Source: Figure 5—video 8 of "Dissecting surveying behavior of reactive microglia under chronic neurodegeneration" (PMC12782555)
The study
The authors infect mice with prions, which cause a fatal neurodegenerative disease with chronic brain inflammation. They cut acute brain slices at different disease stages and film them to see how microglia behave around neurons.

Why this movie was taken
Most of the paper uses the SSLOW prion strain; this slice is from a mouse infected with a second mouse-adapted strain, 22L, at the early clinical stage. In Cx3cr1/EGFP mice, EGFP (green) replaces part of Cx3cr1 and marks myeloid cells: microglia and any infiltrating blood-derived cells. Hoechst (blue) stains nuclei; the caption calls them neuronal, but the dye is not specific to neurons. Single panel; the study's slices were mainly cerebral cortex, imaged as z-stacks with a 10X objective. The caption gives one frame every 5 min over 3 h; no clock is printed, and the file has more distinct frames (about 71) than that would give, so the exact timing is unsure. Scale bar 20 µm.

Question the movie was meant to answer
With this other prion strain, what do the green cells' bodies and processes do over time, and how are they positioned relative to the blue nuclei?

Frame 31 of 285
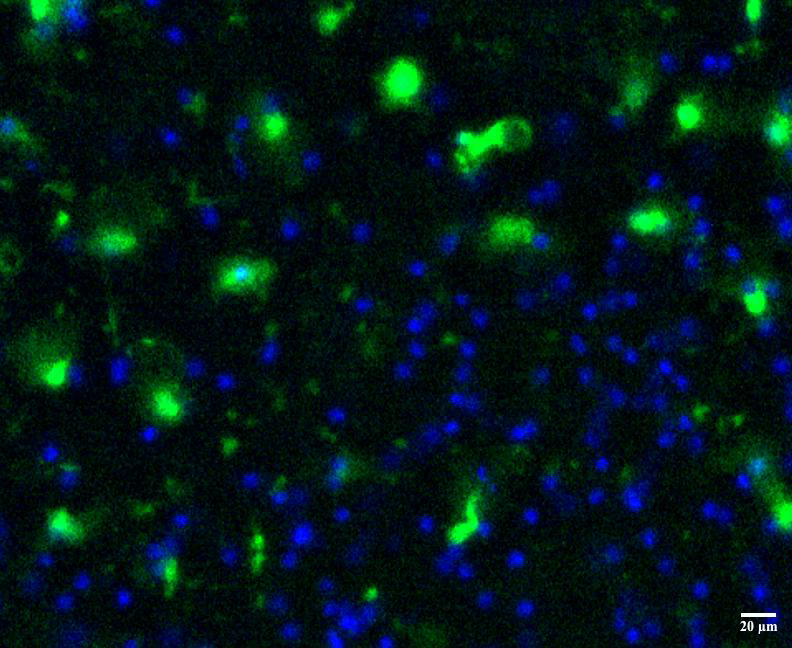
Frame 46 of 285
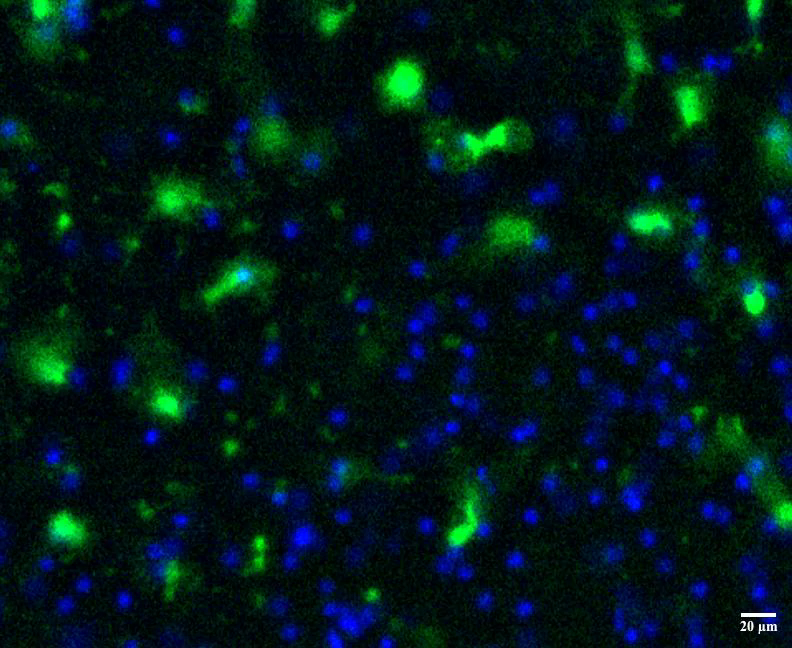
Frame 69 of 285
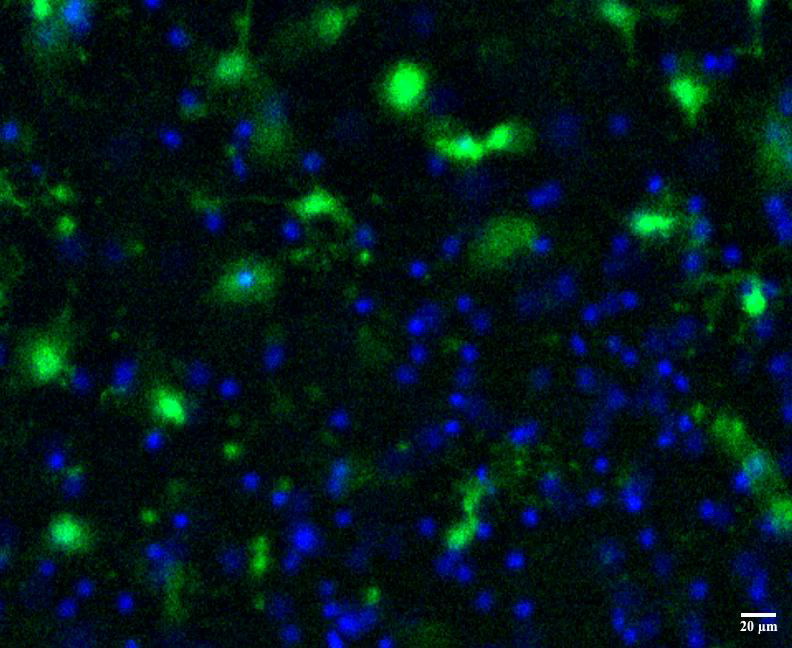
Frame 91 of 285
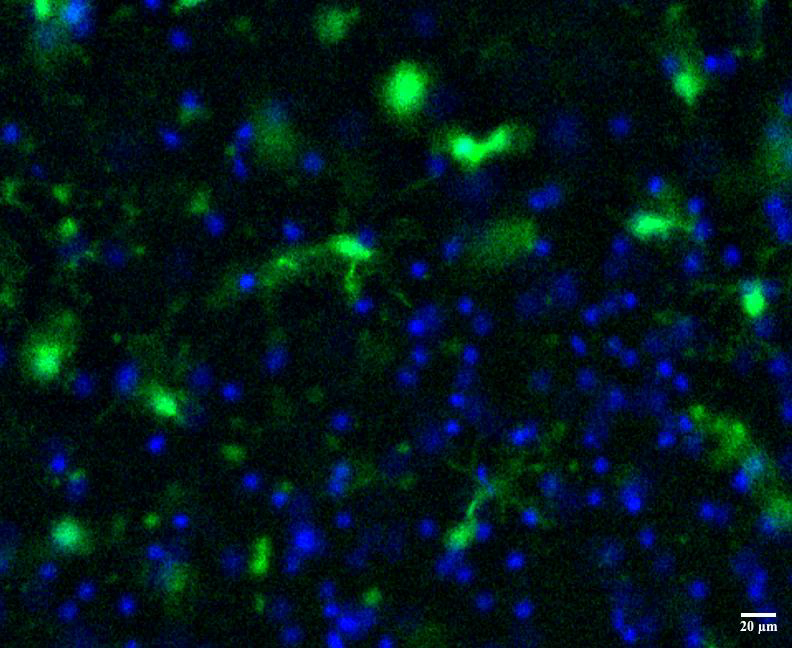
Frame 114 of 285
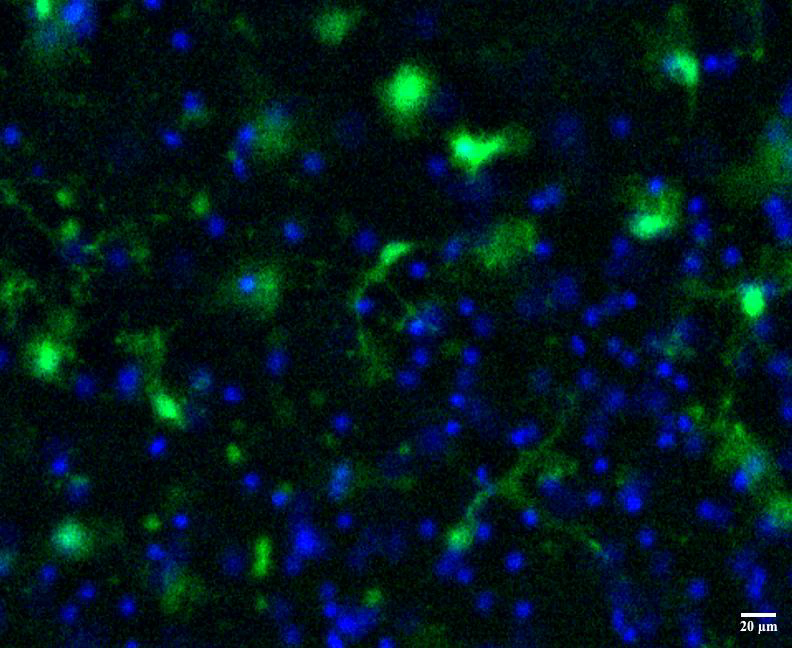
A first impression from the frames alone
A round, dim, Hoechst-negative lobe stays in place after the cell's bulk leaves it. Frames: by frame 31 this cell has a smooth round lobe roughly 15-20 µm wide, with a brighter rim and a darker centre. The rounded, dim outline can still be followed in frames 40-64. The bright bulk then shifts onto the neighbouring nucleus, yet a dim round lobe remains at the same tissue position, joined by a neck, through frame 279. The earlier notes treated the rim as short-lived, but the lobe outlasts it by about two hours. Retracting lamellae and tails elsewhere in this movie mostly change or vanish within tens of minutes. Inference: the lobe may be a thin EGFP-positive sheet moulded over an unlabelled round object, such as a neuronal soma whose nucleus is in another plane, a plaque-like deposit or a very large vacuole. The cell would then hold two targets at once, this object and the Hoechst-stained nucleus. A separate out-of-focus cell body touching the first is the main alternative.

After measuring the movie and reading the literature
A microglial cell leaves a round lobe behind
In a brain slice from a prion-infected mouse, one immune cell shifted its body onto a neighbouring nucleus while a dim, round lobe with no detectable nucleus stayed at its old place for nearly three hours; what, if anything, lies inside the lobe cannot be told from this movie.

What cannot be tested comes first: this movie has no z-planes, soma marker or membrane label, so whether the lobe encloses anything is open. All claims below concern one cell in one 22L movie.

The cell begins as a compact bright body. By 20 minutes its bulk has shifted left toward a Hoechst-stained nucleus, exposing a smooth round lobe where the body had been. After drift correction the lobe wanders only about 3.5 um and stays at roughly five times background to the end. The file holds 38 distinct images, matching the captioned 5-minute interval, so the lobe outlasts the move by about 2.7 hours. The first reader's observation holds.

The lobe has no nucleus this film could detect: its blue signal is 11, below surrounding tissue at 15.5, while the palest nuclei marked read 28-49.

It is probably part of the same cell. It occupied the cell body at the start, a neck remains visible, and at 175 minutes a bright tongue runs from the body into its near half. Neck brightness follows the near lobe, but not the core or far lobe, so exchange through the whole lobe is not shown, and a separate hidden cell or fragment keeps about 12%.

The wrapped-object reading is weaker. A rim is clear in 1 of 35 acquisitions, late profiles are flat or dome-like, and the lobe shrinks from about 20 to 14 um. In Figure 5-video 4, a stalked envelopment shows an off-centre peak in 9 of 10 sampled frames around a bright nucleus. Against simple retraction, the lobe stays round and in place, and one translocating cell in Figure 4-video 1 left nothing comparable. I favour an anchored, slowly retracting remainder (about 50%) over a thin cap on an unlabelled object (about 30%).

It is not clearly unique here: a second cell left a less stable dim patch that later brightened. None of five sibling movies showed a match, but only 8-12 frames of each were viewed.

The source paper says only that 22L cells behave like SSLOW cells. It reports cells keeping one soma while taking another, and reversing envelopment (Figure 5b); this is the nearest known result. What is left is one cell whose retained part lacks a detectable nucleus. Earlier fixed-tissue work includes 22L envelopment. Six searches found nothing closer. This is a modest variant of known behaviour.

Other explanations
(a) Thin sheet or cap over an unlabelled round object (soma without visible nucleus, deposit), about 30%. For: soma-like size, fixed place, round outline, rim in 1 acquisition; labelled precedent in Fig 5-video 4, where the radial profile peaks off-centre in 9 of 10 sampled frames. Against: rim in only 1 of 35 acquisitions, outline shrinks, no Hoechst. The slice is stated as 20 um, imaged as 10 sections at 2 um, so a nucleus in another plane should show as blur if the movie is a projection; the text does not say. An unstained or cut-away nucleus stays possible.
(b) Separate cell or fragment hidden under the bright body at first and exposed later, about 12%. For: early saturation could hide it; core and far lobe are independent of the neck. Against: no nucleus, neck visible, tongue at 175 min, edge 20-80% mostly 3-6 um.
(c) Giant vacuole or phagosome, about 5%. Against: it does not travel with the cell, and its centre is EGFP-positive.
(d) Saturation, bleaching, drift or compression, about 3%. Lobe unsaturated after 20 min, drift-corrected, seen in every later image.

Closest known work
Nearest, opened: PMC12782555 (source). Same: one EGFP cell holds one soma while moving onto another, and envelopment reverses. Differs: targets have Hoechst nuclei. What is left as new: one cell whose retained part has no detectable nucleus and lasts about 2.7 h.
PMC11601909 (passages opened): partial envelopment in fixed tissue, including 22L (mean 18.1%), described as one-to-one; no dynamics.
PMC13365027 (passages opened): mobile microglia in aged slices, same setup; no prion, envelopment not increased.
PMC4553390, PMC9674339 (not opened; search results only): live engulfment of dying neurons in zebrafish.
Six searches of titles and abstracts gave no closer match; this does not show absence from print.

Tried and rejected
1. A microglial nucleus moving out of the lobe: faint blue in the bulk (about 29) is within the saturated-green leak (median 32); unusable.
2. A lasting dark-centred shell: rejected; 1 of 35 acquisitions.
3. Whole lobe pulsing with the neck: rejected; core 0.37 and far lobe 0.05 are not significant.
4. Absolute size match with Fig 5-video 4: unsafe; by the bars, nuclei there look smaller. That positive control used radial profiles, not the identical ring metric.
5. Bleaching: a dim control body is 90 at 80 min and 82 at 185 min, range 74-100, so little fading.
6. 'Other lamellae vanish in tens of minutes': only partly true; the X-shaped cell's lamella and several blurred bodies persist.
Not run (no calls left): neck correlation without the 175-min event; frame-by-frame search of sibling movies; count of all translocating cells that leave no lobe.

